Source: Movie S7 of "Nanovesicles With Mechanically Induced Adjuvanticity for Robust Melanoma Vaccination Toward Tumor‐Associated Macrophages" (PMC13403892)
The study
The authors make nanovesicles of differing stiffness, apply them to macrophages, and test whether mechanosensitive pathways, including the ion channel Piezo1, are involved in the response.

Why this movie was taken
It is the reference condition of a calcium imaging series, using Yoda1 (5 µM, a Piezo1 agonist) instead of nanovesicles. The cells are RAW264.7 mouse macrophages, described in the methods as M2-like (IL-4-treated), loaded with the calcium dye Fluo-4 AM (green, brighter when intracellular calcium rises) and filmed by confocal microscopy at 37°C in calcium-containing medium. Left: Yoda1 alone, GsMTx4(-). Right: Yoda1 after 30 min with GsMTx4 (3 µM, an inhibitor used to block Piezo1), GsMTx4(+). Above each is a plot of fluorescence change (F-F0) against time, already complete in the first frame. One image every 15 s for 10 min, 41 frames; clock printed in green. Scale bar 10 µm. The exact moment of Yoda1 addition relative to the first frame is not stated.

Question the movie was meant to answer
Does Fluo-4 fluorescence in the macrophages change over 10 min with Yoda1, and does GsMTx4 pre-treatment make a difference?

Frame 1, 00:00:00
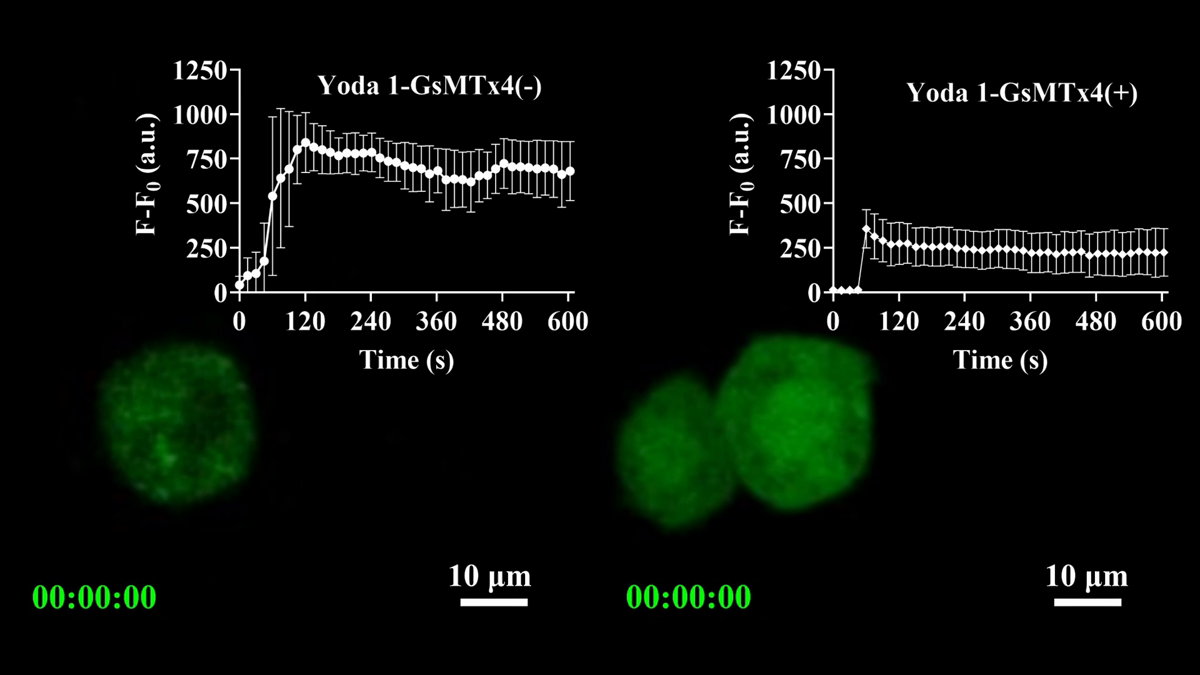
These macrophages keep resting cytosolic calcium near 100 nM, about ten-thousandfold below the medium, by pumping it out through the plasma membrane and into the endoplasmic reticulum. Piezo1, a trimeric cation channel in the plasma membrane, normally opens when membrane tension rises. Yoda1 binds the channel and favours its open state, so calcium should enter without a stiff particle pressing on the cell. Entry can be amplified by store release and is opposed by the pumps. GsMTx4, a spider-venom peptide, inserts into the outer lipid leaflet and blunts tension gating of several cationic mechanosensitive channels, so it is not a Piezo1-only blocker.

The cells appear to be at or near rest. The untreated macrophage has dim, patchy Fluo-4 with a darker area, probably the nucleus; the brighter specks may be dye trapped in organelles. The two touching GsMTx4-treated cells are brighter and more even, with a bright centre in the larger one that is probably its nucleus. Because Fluo-4 reads a single intensity, this difference could reflect dye loading, cell thickness or focus as easily as higher calcium, so each cell must be judged against its own start. The plots already summarise the whole recording; these cells have yet to show a response.

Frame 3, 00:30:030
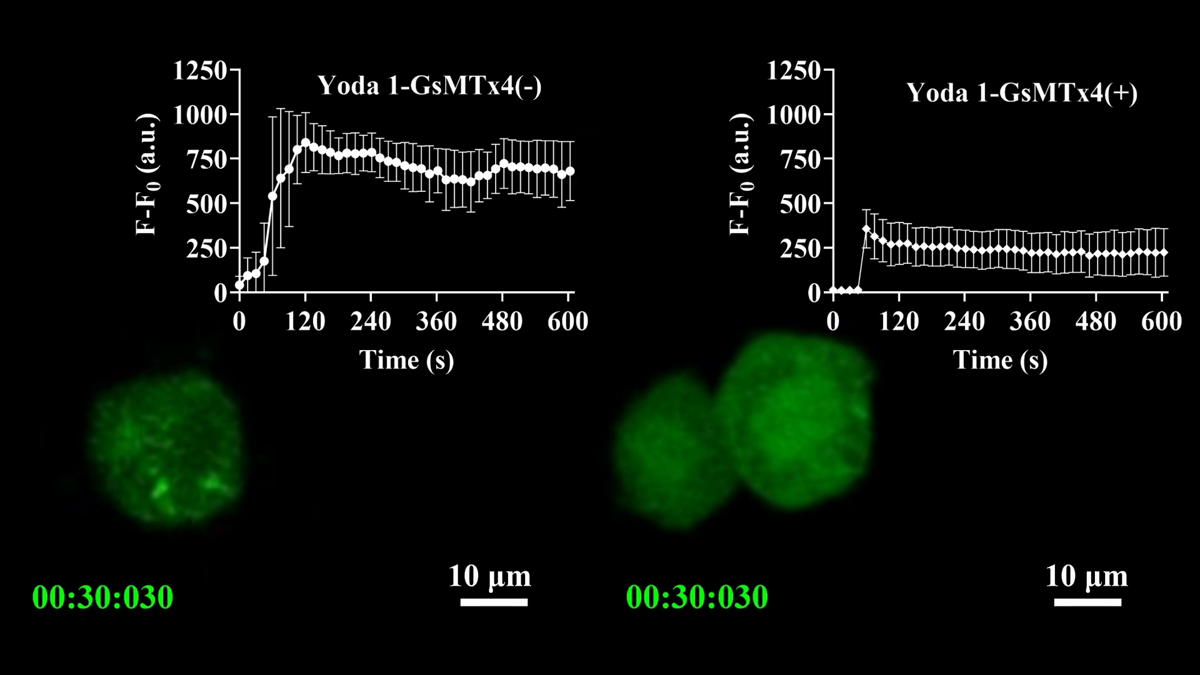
Neither condition has produced a cell-wide calcium rise by 30 s, so Piezo1-driven entry has probably not yet outrun the pumps, or Yoda1 has not yet reached or acted on the channels. The untreated macrophage stays dim overall, with a few brighter specks near one edge. Free calcium would spread through a cell about 20 µm wide within seconds, so small, sharp specks fit dye trapped in organelles better than cytosolic entry, although brief local release cannot be excluded at one image per 15 s.

This cell also shifted, and its profile shrank and then widened again while the dark, probably nuclear area faded and partly returned. That suggests a change in the optical section, perhaps from disturbance of the medium, more than real contraction. The GsMTx4-treated pair holds its shape and near-baseline brightness. The plotted untreated mean is already slightly up here, but its wide error bars suggest uneven starts between cells or unstable baselines. Inhibition cannot be judged yet.

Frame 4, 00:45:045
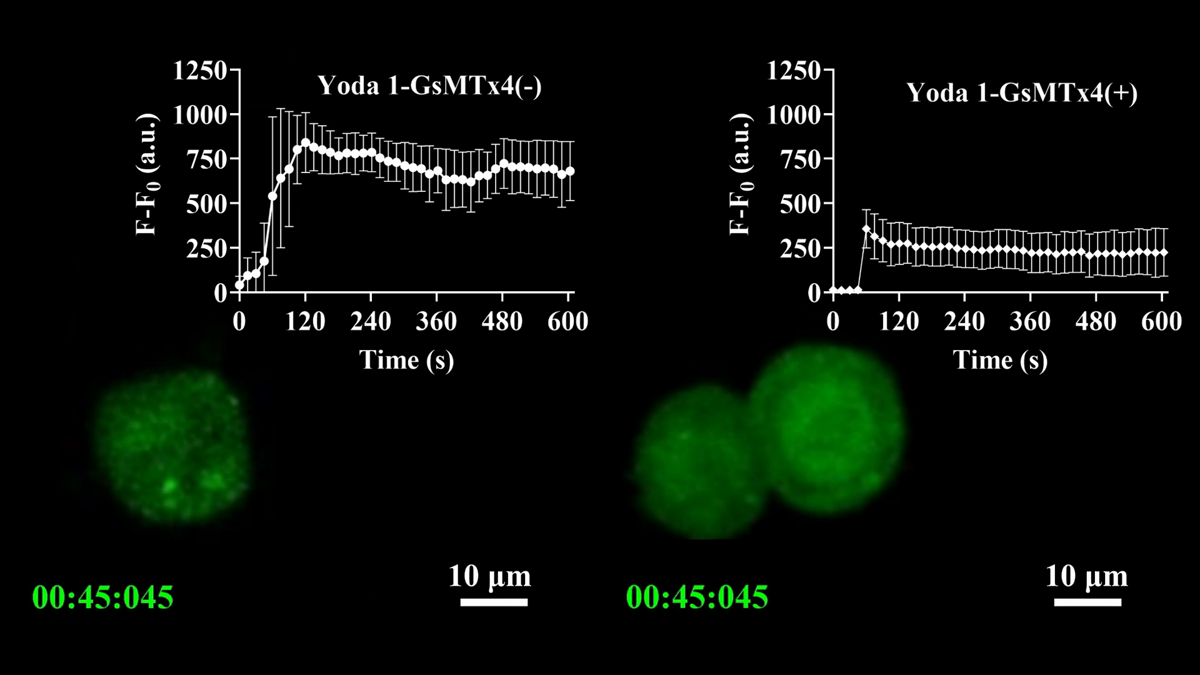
Both sets of macrophages still hold cytosolic calcium near its starting level at 45 s, so any Piezo1 opening has yet to produce a cell-wide rise in the cells shown. The untreated cell stays dim, and its two brightest specks persist in nearly the same places. That favours dye held in organelles over brief calcium release. The untreated mean has climbed to roughly 175 with a wide spread, so other cells in that group may already be responding; macrophages probably differ in channel number, store filling or exposure to Yoda1.

The GsMTx4-treated pair moved together by a few micrometres and now looks rounder, with a more clearly bounded bright centre, probably the nucleus, in the larger cell. Because brightness barely changed, this fits a shift in position and focal plane better than calcium-driven contraction. Fluid added with the agonist could cause it, but the timing of addition is unknown. Inhibition still cannot be judged.

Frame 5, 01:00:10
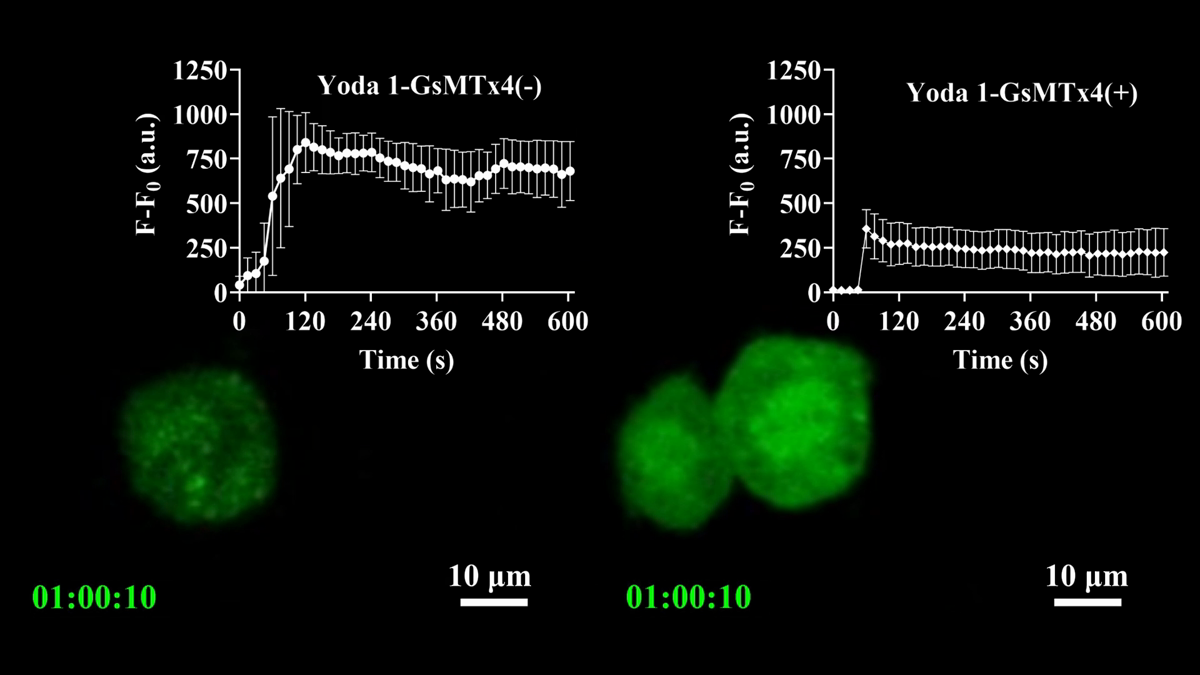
The GsMTx4-treated macrophages are the first cells shown to respond: within one 15 s interval Fluo-4 brightens by about a third in the larger cell and slightly more in the smaller, most strongly in their probably nuclear centres. Calcium passes readily through nuclear pores, and Fluo-4 often looks brighter in the nucleus, so this pattern need not mean nuclear release. The pair has returned to the place and angular outline it had at 30 s, so a changed optical section does not explain the gain over that image, and the treated mean jumps from near zero to about 350. GsMTx4 has therefore not abolished the response. Yoda1 acts on the channel itself, so a lipid-acting peptide may block it incompletely; in cortical networks 3 µM GsMTx4 suppressed the effect of 10 µM Yoda1 but not of 30 µM (PMC10968310). The near-simultaneous onset suggests shared arrival of Yoda1.

The untreated macrophage is displaced by about 4 µm yet remains dim and speckled, so being disturbed is not enough to raise its calcium. Its group already averages about 540 with very wide error bars, so other untreated cells have probably responded and this one lags.

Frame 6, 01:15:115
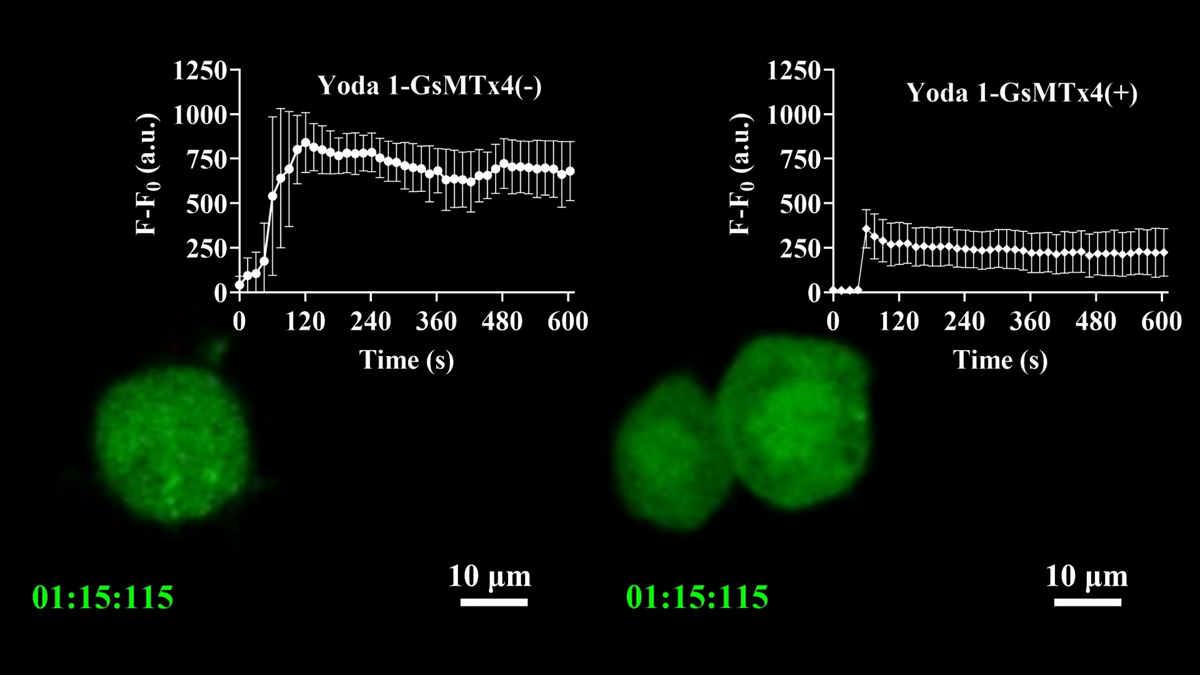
The untreated macrophage now responds: Fluo-4 brightens across the whole cell within one 15 s interval, filling the formerly dark, probably nuclear region and partly submerging the specks. A rise in free cytosolic calcium would do this, because it spreads everywhere and into the nucleus, whereas organelle-trapped dye stays put. Yoda1-opened Piezo1 probably starts the entry, with store release possibly adding to it; the images cannot separate the two. The cell also shifted about 4 µm, and small projections appeared beyond its edge, either membrane extensions or fragments brought into focus, so a changed optical section may add to the brightening. The group mean climbs to roughly 640, still widely spread, as expected if cells start at different times.

The GsMTx4-treated pair holds its shape but loses about half of its gain in the same 15 s, a proportionally steeper fall than its group mean (about 350 to 315). Bleaching would not act that fast, so pumps are probably outpacing a smaller or already declining influx, to which Piezo1 inactivation could contribute. Both cells remain brighter than at the start.

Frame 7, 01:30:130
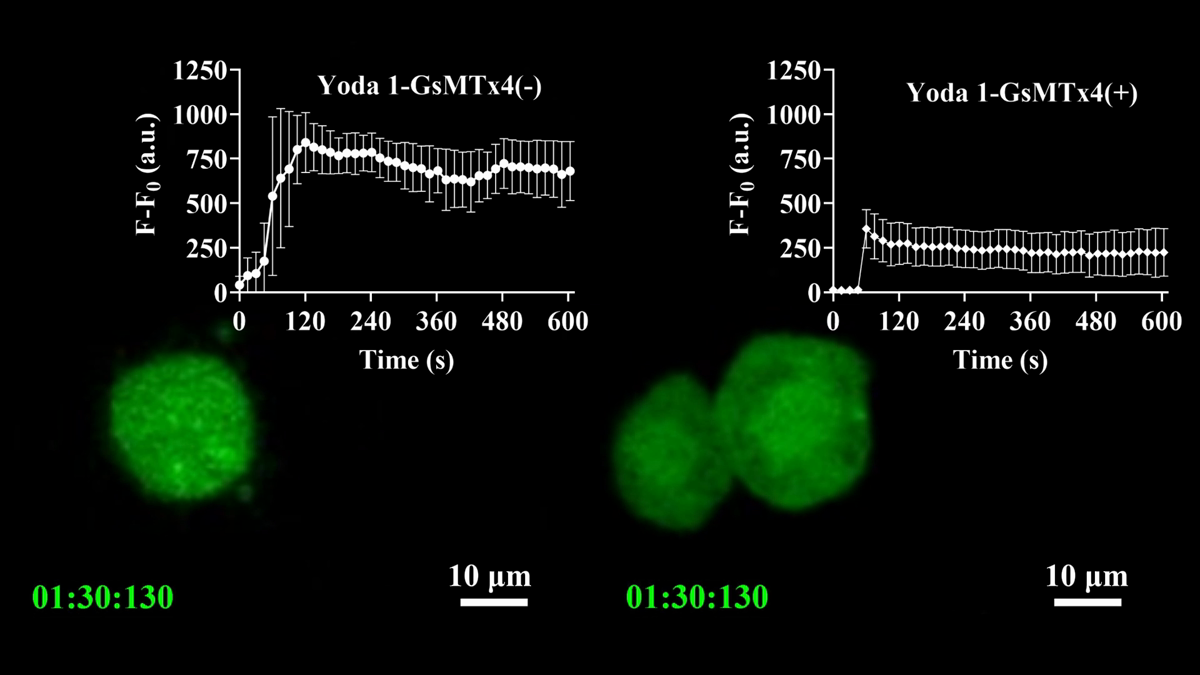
Calcium is still building in the untreated macrophage: Fluo-4 brightens further across the whole cell, but by less than in the previous interval. Influx therefore probably still exceeds extrusion, while the pumps, which speed up as calcium rises, begin to close the gap. The brightest patch lies near the edge where the specks were, so dye in organelles or a thicker region probably adds to it, rather than a local calcium source.

The cell's profile is also about 2 µm narrower and has shifted roughly 3 µm. Calcium-activated myosin could contract and round it, but similar changes came before the rise, so a different optical section remains possible and could alter brightness too. The small bodies beyond its edge now look rounder; they may be blebs, vesicles or cross-sectioned protrusions.

The GsMTx4-treated pair stays in place and dims slightly, as its mean drifts to about 285 while the untreated mean nears 700. That divergence is consistent with GsMTx4 limiting sustained entry, though it does not prove Piezo1 specificity.

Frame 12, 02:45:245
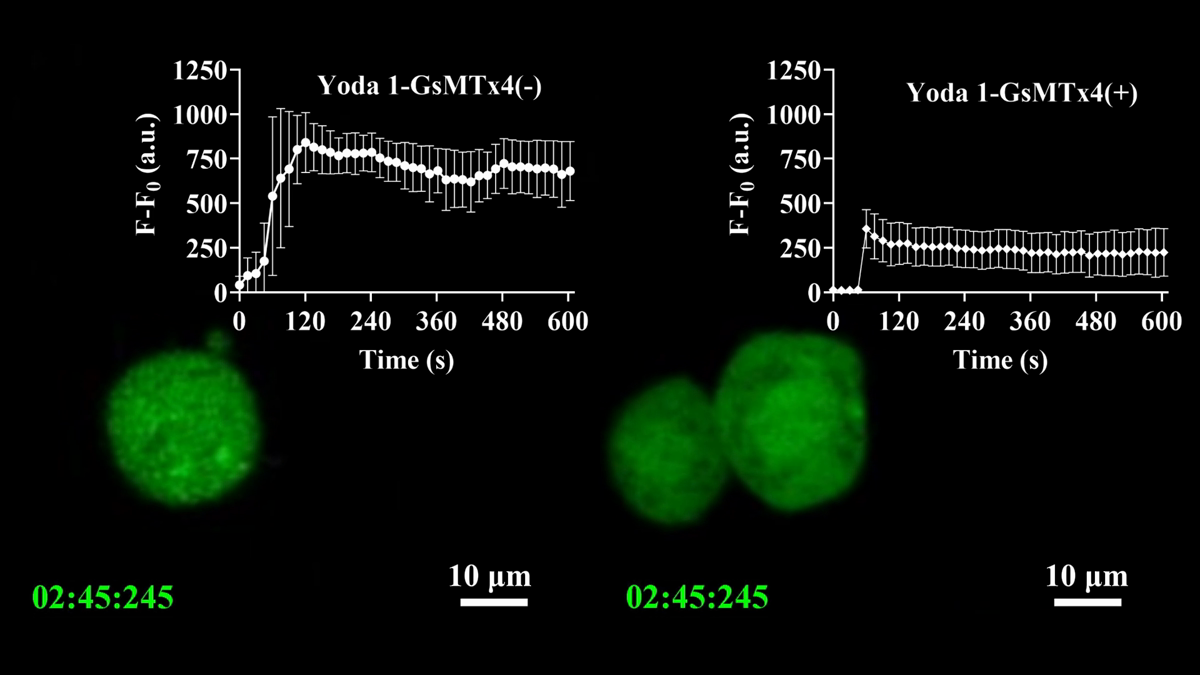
Calcium in the untreated macrophage has stopped climbing: Fluo-4 in the cell shown crested at 90 s, about half a minute before its group mean, and has since eased by roughly a tenth toward a high plateau across the whole cell. Part of that easing may come from the thinner profile at 90 s. Entry and extrusion are probably now nearly balanced. Yoda1 is known to slow Piezo1 inactivation (PMC4456433), which could sustain entry, and store-operated channels may contribute; partial Fluo-4 saturation could also flatten the signal. The group mean peaks near 840 at 120 s, then eases to about 785. Its error bars narrow sharply as the late responders catch up, supporting staggered onset.

The untreated cell has regained its width and become rounder, which weakens the idea of calcium-driven contraction. One round body about 3 µm wide now stays against its edge for over a minute, so it is probably a bleb or attached vesicle holding dye-filled cytoplasm.

The GsMTx4-treated pair has stopped dimming and holds about 10–20% above its starting brightness, with its mean near 255. Its response is smaller but has not fully recovered, consistent with a smaller sustained influx balanced at a lower level.

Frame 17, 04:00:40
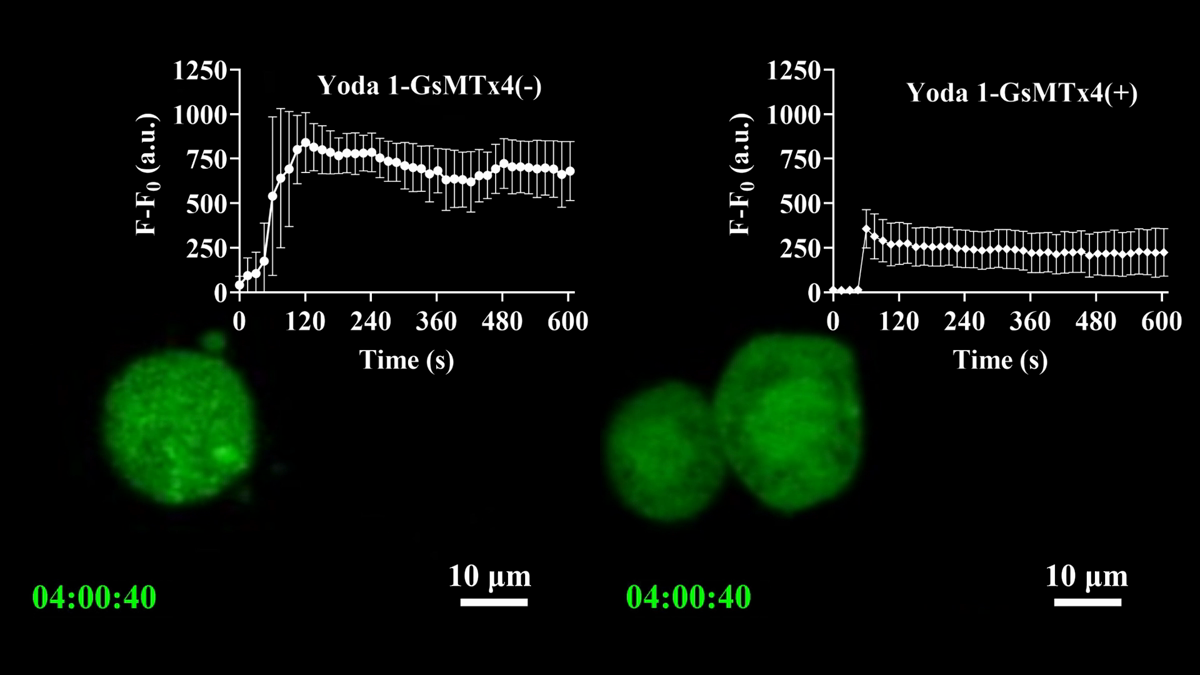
Calcium stays on its plateau in the untreated macrophage, with Fluo-4 high across the whole cell and the group mean flat near 780. Released store calcium would normally be pumped out or taken back up within a minute or two, so a plateau this long probably needs continuing entry from the medium, through Yoda1-bound Piezo1, store-operated channels or both. In endometrial stem cells Yoda1 raised calcium only when calcium was outside, and blocking store-operated entry reduced part of the rise (PMC8998223). The cell also keeps its dye and round outline, which argues against gross membrane rupture as the source.

The bright patch near its edge fades and returns in roughly the same place, ending brighter. This fits a dye-rich organelle drifting through the optical section better than a lasting local calcium source, though a brief local release remains possible. The attached round body persists without obvious growth, while two much fainter bodies become visible just off another part of the rim.

The GsMTx4-treated pair keeps its brightness, still above its start, with a mean near 245, so its smaller response is also sustained. The smaller cell is rounding, its long axis shortening by about 1 µm.

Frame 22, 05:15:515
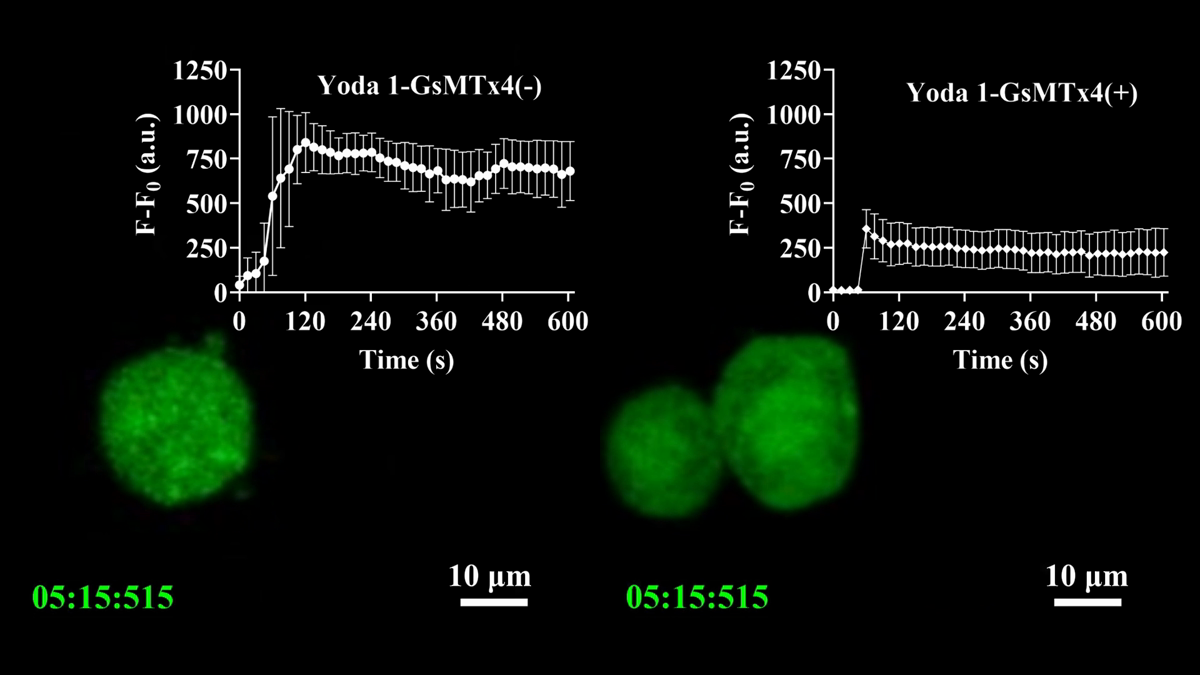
Calcium in the untreated macrophages is probably easing down slowly while staying far above rest: the group mean slips from about 785 to 700. The cell shown stays bright throughout, with no change larger than its frame-to-frame flicker. A drift this slow suggests that entry still nearly matches removal, with the balance tipping slightly. Known mechanisms include calmodulin activating the plasma-membrane calcium pump and calcium-dependent inhibition of store-operated channels; gradual Piezo1 desensitisation is also possible. Dye loss is a weak explanation, because in this study's companion recording untreated macrophages given only PBS stay within about 25 units of baseline for ten minutes.

A second small round body, about 2–3 µm across, stands out just off the untreated cell's rim at 270 s and then dims, while the first persists without clear growth. It may be a bleb or a released vesicle, or a neighbouring protrusion passing through focus. The cell otherwise keeps its round outline and its dye.

The GsMTx4-treated pair keeps its brightness, but both profiles are slowly shrinking, by about 6–7% since 165 s, and the smaller cell becomes nearly circular. The pair may be rounding up or losing attachment; a focus drift could do the same.

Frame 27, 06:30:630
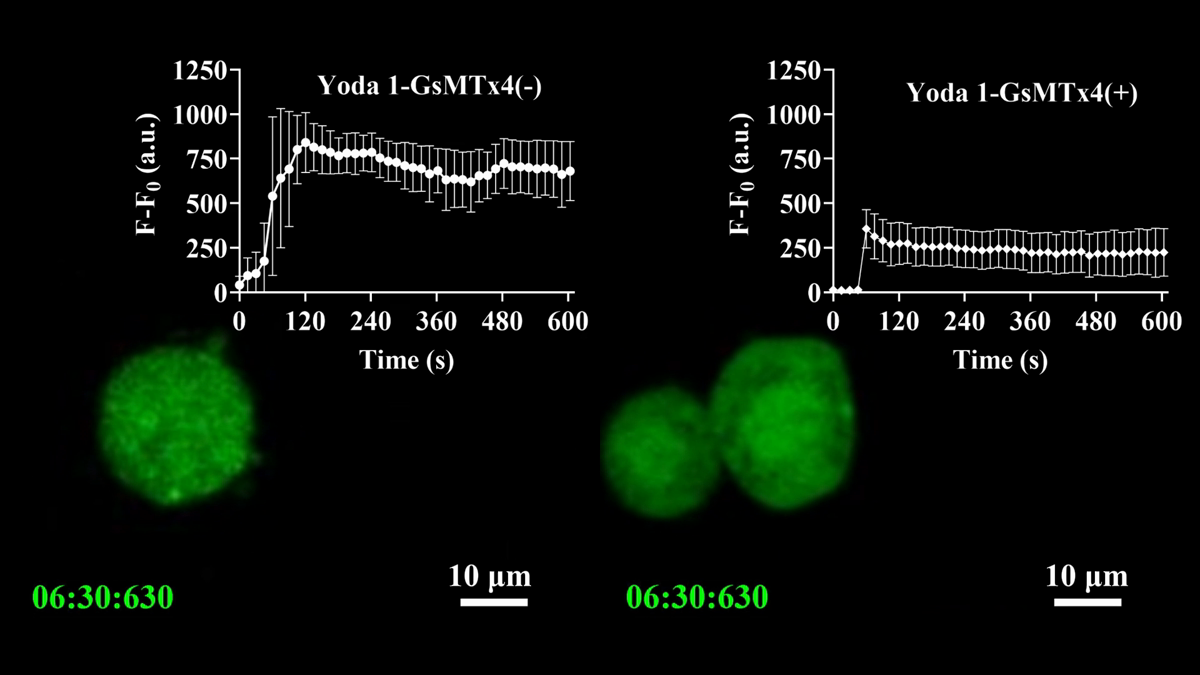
Calcium in the untreated macrophages keeps drifting down while staying far above rest: the group mean eases from about 700 to 635, so removal probably exceeds entry by a small margin. The cell shown dims by about 5%, most of it in one step at 375 s. At that same moment its profile widens slightly and a new short tip appears on its rim, so a small change in spreading or optical section probably contributes. The second rim body fades over this interval. The cell's edge patch has blended into the surrounding cytoplasm while a speck elsewhere persists, as expected of dye-rich organelles moving through the section.

The GsMTx4-treated mean also slips, from about 240 to 220. In the companion PBS recording the cells presumed to have received GsMTx4 lose a similar amount by slow drift over these minutes, so dye loss or focus could account for this small decline without any fall in calcium entry. In the larger treated cell the probable nucleus stands out a little more, perhaps from cytoplasmic dye loss or focus. Both treated cells keep their brightness as their profiles go on contracting. The treated response remains smaller but sustained.

